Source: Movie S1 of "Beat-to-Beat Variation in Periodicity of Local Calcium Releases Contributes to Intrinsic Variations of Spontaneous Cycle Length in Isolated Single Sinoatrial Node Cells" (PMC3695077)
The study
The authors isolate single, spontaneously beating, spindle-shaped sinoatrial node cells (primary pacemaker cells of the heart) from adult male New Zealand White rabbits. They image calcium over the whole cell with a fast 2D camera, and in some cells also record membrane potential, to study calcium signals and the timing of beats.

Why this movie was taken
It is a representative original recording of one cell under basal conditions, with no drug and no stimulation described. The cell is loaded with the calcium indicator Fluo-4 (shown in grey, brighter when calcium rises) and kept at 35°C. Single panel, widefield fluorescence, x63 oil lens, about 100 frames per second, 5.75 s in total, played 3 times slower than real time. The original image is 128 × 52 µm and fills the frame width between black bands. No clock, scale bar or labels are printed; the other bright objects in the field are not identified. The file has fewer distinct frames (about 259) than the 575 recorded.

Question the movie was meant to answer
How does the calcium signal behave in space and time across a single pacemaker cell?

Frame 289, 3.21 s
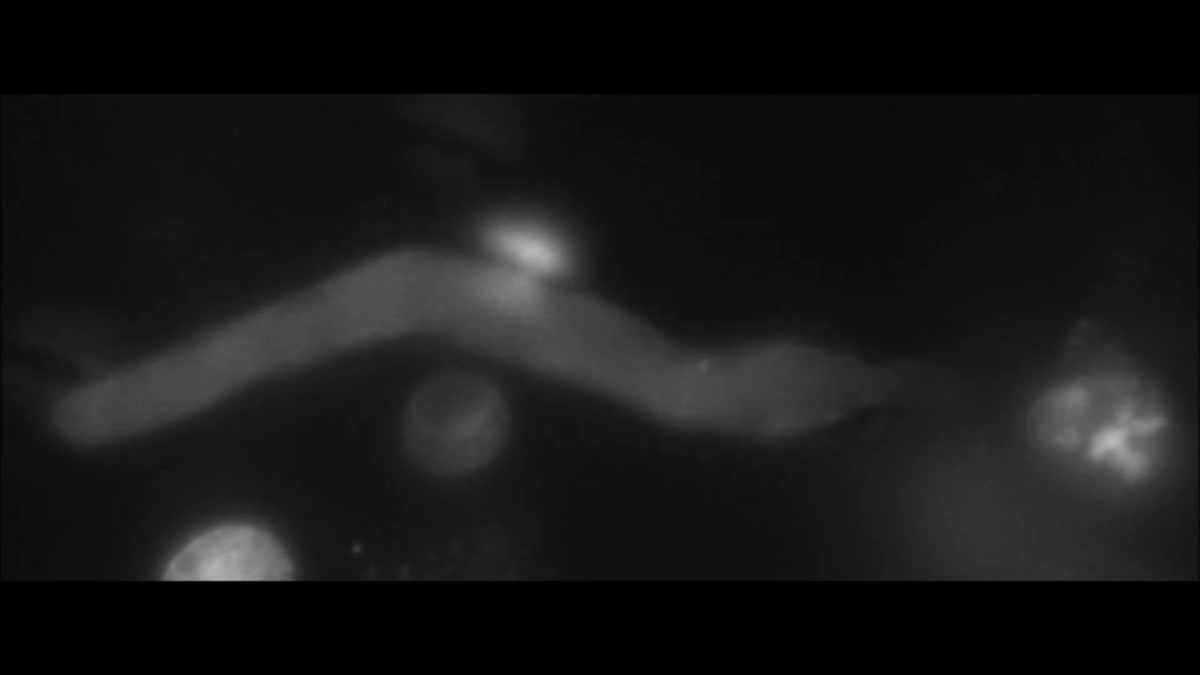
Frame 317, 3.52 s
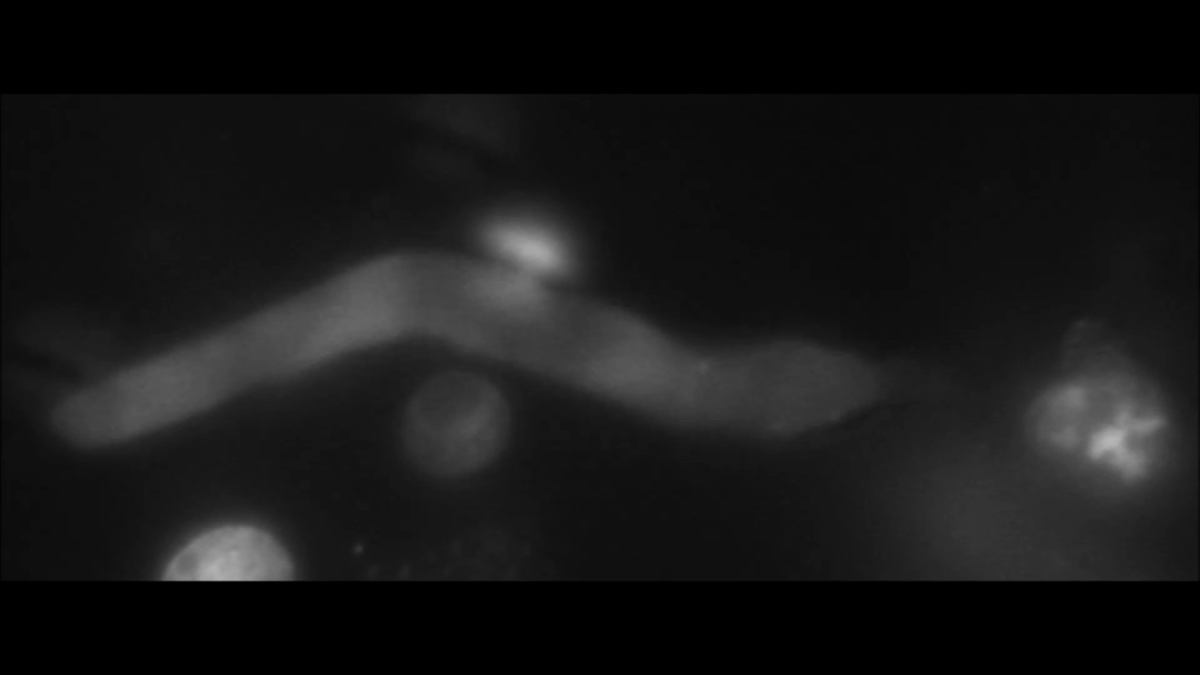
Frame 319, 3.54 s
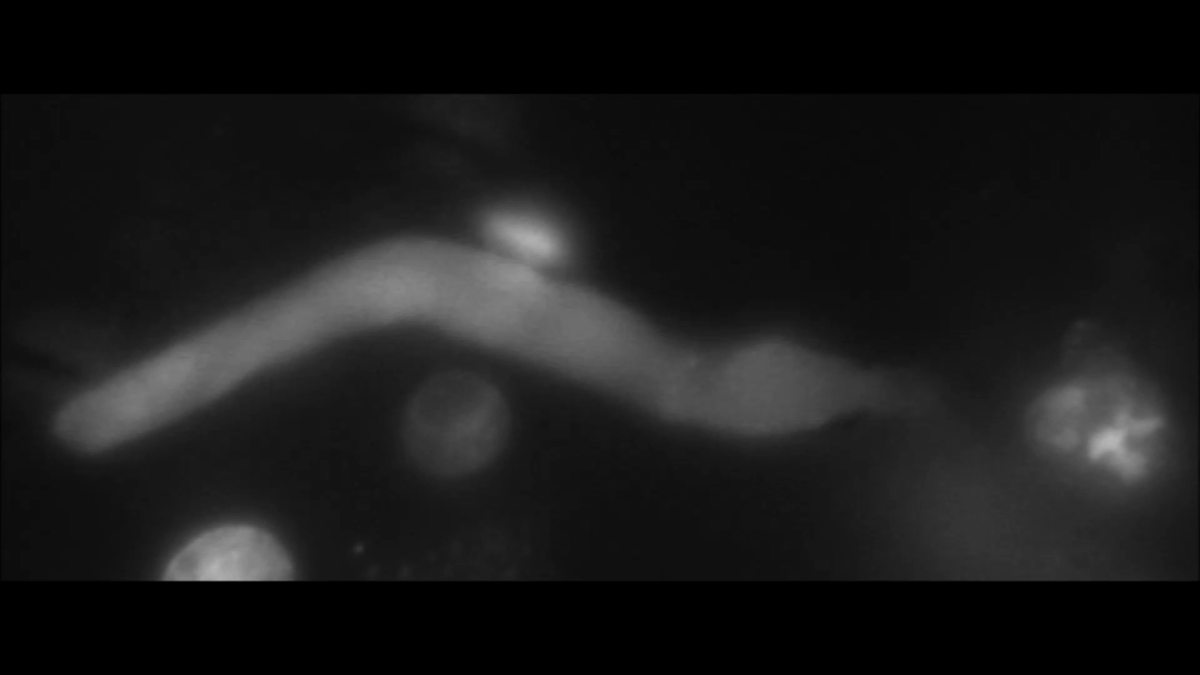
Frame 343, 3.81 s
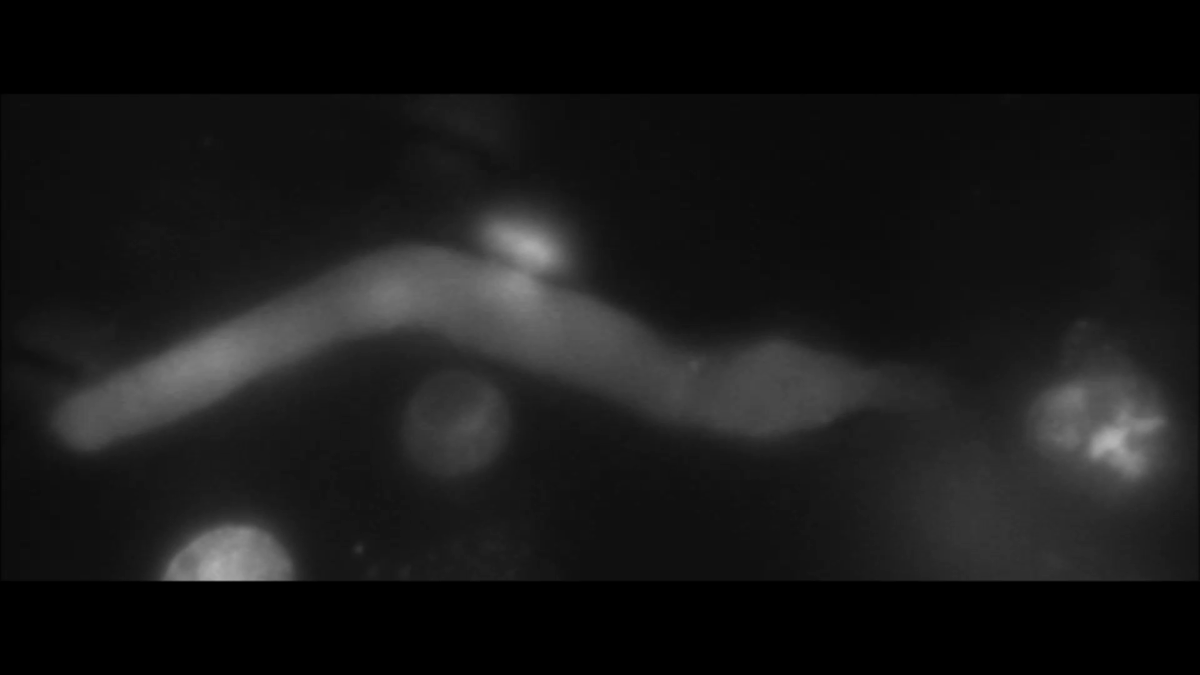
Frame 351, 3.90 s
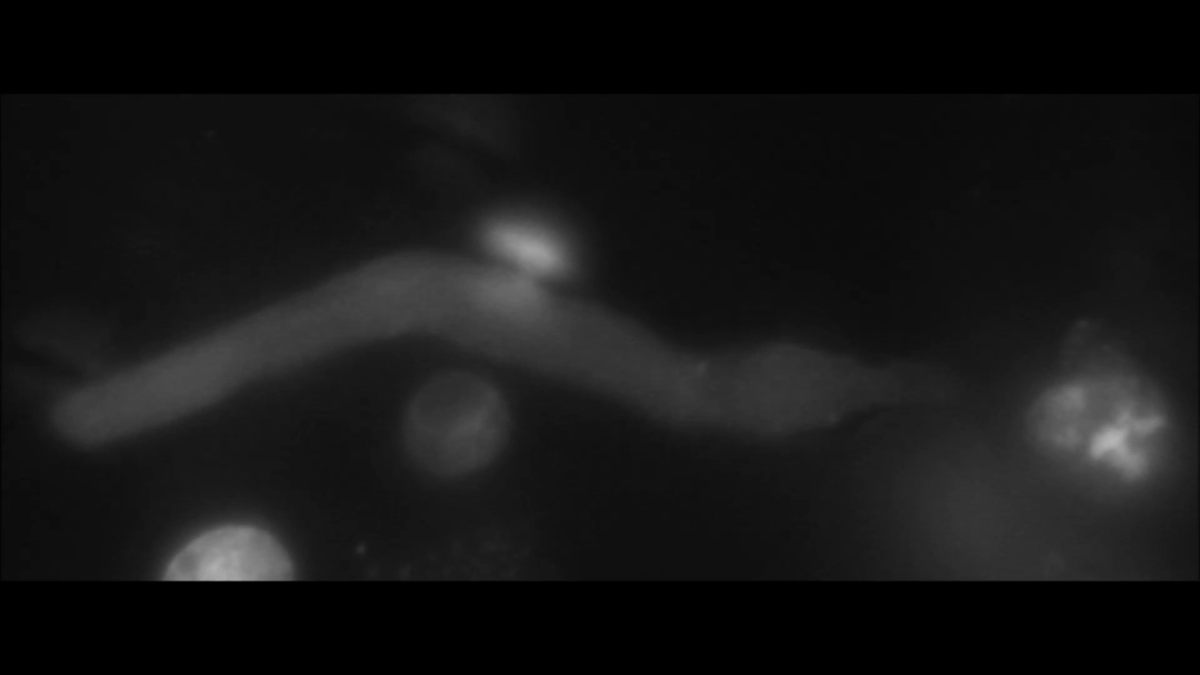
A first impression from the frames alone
Distant release sites start almost together while the cell between them stays quiet. Seen: at 3.49 s two patches, each about 4 µm long, appear together more than 30 µm apart, with the bend between them dim for about 30 ms. Paired sites also start 10-30 ms apart near 1.01/1.04, 2.09/2.12, 2.35/2.36 and 5.32 s. A wave at 0.2-0.3 mm/s would need over 100 ms to cross 30 µm. Inference: either each site recovers on a similar clock reset by the previous action potential, or membrane voltage shared along the cell recruits distant sites early, through low-voltage-activated calcium channels for example. The second would make local release partly voltage-synchronised rather than purely spontaneous.

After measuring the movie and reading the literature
Distant calcium flashes start nearly together before beats
In one beating heart pacemaker cell, two calcium release zones about 40 µm apart started within 20-25 ms of each other in 11 of 20 beats, in 7 of them while the middle was still dark, which the source paper already describes and which shared timing from the previous beat may explain.

What could not be tested comes first: this cell has no voltage record, and no movie has voltage clamp or channel block. The cause of the timing is therefore inferred.

A sinoatrial pacemaker cell releases calcium in patches before each beat. The first reader saw two distant patches begin together at 3.49 s while the bend stayed dark. That is real. The inner arm rises at frame 313, the stretch before the narrowing, about 40 µm away, at 314, and the bend at 318. Further sites toward the tip join, so it is a many-site event, and no wave crosses. Across the cell's 20 beats, the two zones start within 2 frames, both at least 22 ms before the global rise, in 11; in only 7 are all middle bins later than both. Six beats differ by more than 40 ms. The zones are partly, not tightly, locked.

Does this need a shared signal? Both zones start about 175 ms after the previous peak, and both follow the time of the next action potential; allowing for that leaves a correlation of 0.21 (p 0.37), an imperfect correction. A hazard test shows that a distant onset predicts another beyond elapsed time up to 22 ms before the global rise (log-odds 1.05, null -0.06±0.45), but not when counting stops at 45 ms (0.07, null -0.20±0.64), with few events. So independent reset clocks are enough, as far as can be seen, for early releases, and not enough late. The late part can be the upstroke itself: Figure S1, from the other cell, shows voltage changing fastest slightly before calcium and already accelerating tens of ms earlier. The named pair, 33-45 ms ahead, sits near that edge.

In the second movie, with voltage, separated pairs below -50 mV occur in 11 of 13 beats at a low threshold but only 5 of 13 at a higher one, mostly at -51 to -56 mV. The pattern repeats, weakly, and often when depolarisation has begun.

The paper reports it. Its Results say releases 'appear relatively synchronously in geographically diverse locations', with this movie and Figure 2 as the example, and the Introduction gives store refilling as the reason. Figures 4, S1 and S2 show release with voltage and overlap. Voltage recruitment is in print too (reviews). What remains is a timing measurement in one cell: sound, but ordinary.

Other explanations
1. Action-potential upstroke or its foot already begun: about 20% for the named pair, and the likeliest source of the late excess. For: pair onset is 33-45 ms before the steepest calcium rise; in Fig S1 steepest dV/dt comes roughly 10 ms before steepest dF/dt, and dV/dt is already climbing a few tens of ms before it (read by eye). So my 22 ms limit can include early upstroke. Against: 5 of 20 beats have both zones within 2 frames ≥45 ms early, and in Movie S2 Vm passes -45 mV only about 33 ms before the voltage peak.
2. Shared voltage recruiting distant sites in diastole through low-voltage-activated channels: about 8%. For: flat distance dependence and late excess; most Movie S2 pairs lie at -51 to -56 mV, where depolarisation has begun. Against: no detected excess before 45 ms; in the short cycle of Fig S1 the calcium surge precedes the dV/dt rise, the opposite order for early release. Not excluded.
3. Calcium wave between the sites: under 2%; the bend falls while both ends rise.
4. Blended frames, drift or lamp flicker: under 3%; patches are bounded and grow, and removing the common-mode rise leaves 0.76 at 22 ms and 0.07 at 45 ms.

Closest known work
Nearest: PMC3695077 (opened, source): same cell, movie and phenomenon, explained by shared reset. Left over: my pairwise timing and hazard test, one cell, no new biology.
PMC10150214 (opened; 2023 review): partial synchronisation of releases, and Cav1.3/Cav3.1 opening increasing their amplitude, size and frequency during depolarisation; the reader's second inference in general form.
PMC4313592 (opened; 2015 review): cites Huser 2000, cat pacemaker cells, T-type channels triggering sparks late in depolarisation, reduced by nickel; no distant-pair timing.
PMC8063038 (opened): guinea-pig cells, release synchronisation rises with cAMP; no distant-pair timing in the passages read.
Lyashkov 2018 (PMC5883559) and an id tried for Huser 2000 were not in the open collection; not read.

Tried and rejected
Permuting paired latencies gave tighter than chance at 5 and 7% thresholds (17 against 38 ms, p 0.003-0.005; p 0.016-0.023 with censoring) but not at 10% (28 against 34 ms, p 0.21), and the fraction within 2 frames was not significant (p 0.07-0.30). The first hazard test used walked-back onsets that can be biased to the shared nadir; it was repeated with plain threshold crossing and common-mode removal. At 10% threshold the 45 ms test is also null (-0.18 against -0.41±0.97). Movie S2 pair counts fell from 11 to 5 of 13 between the 4 and 6% thresholds, have no shuffled null, and rest on every second frame. Its first cycle was skipped for the fade-in.

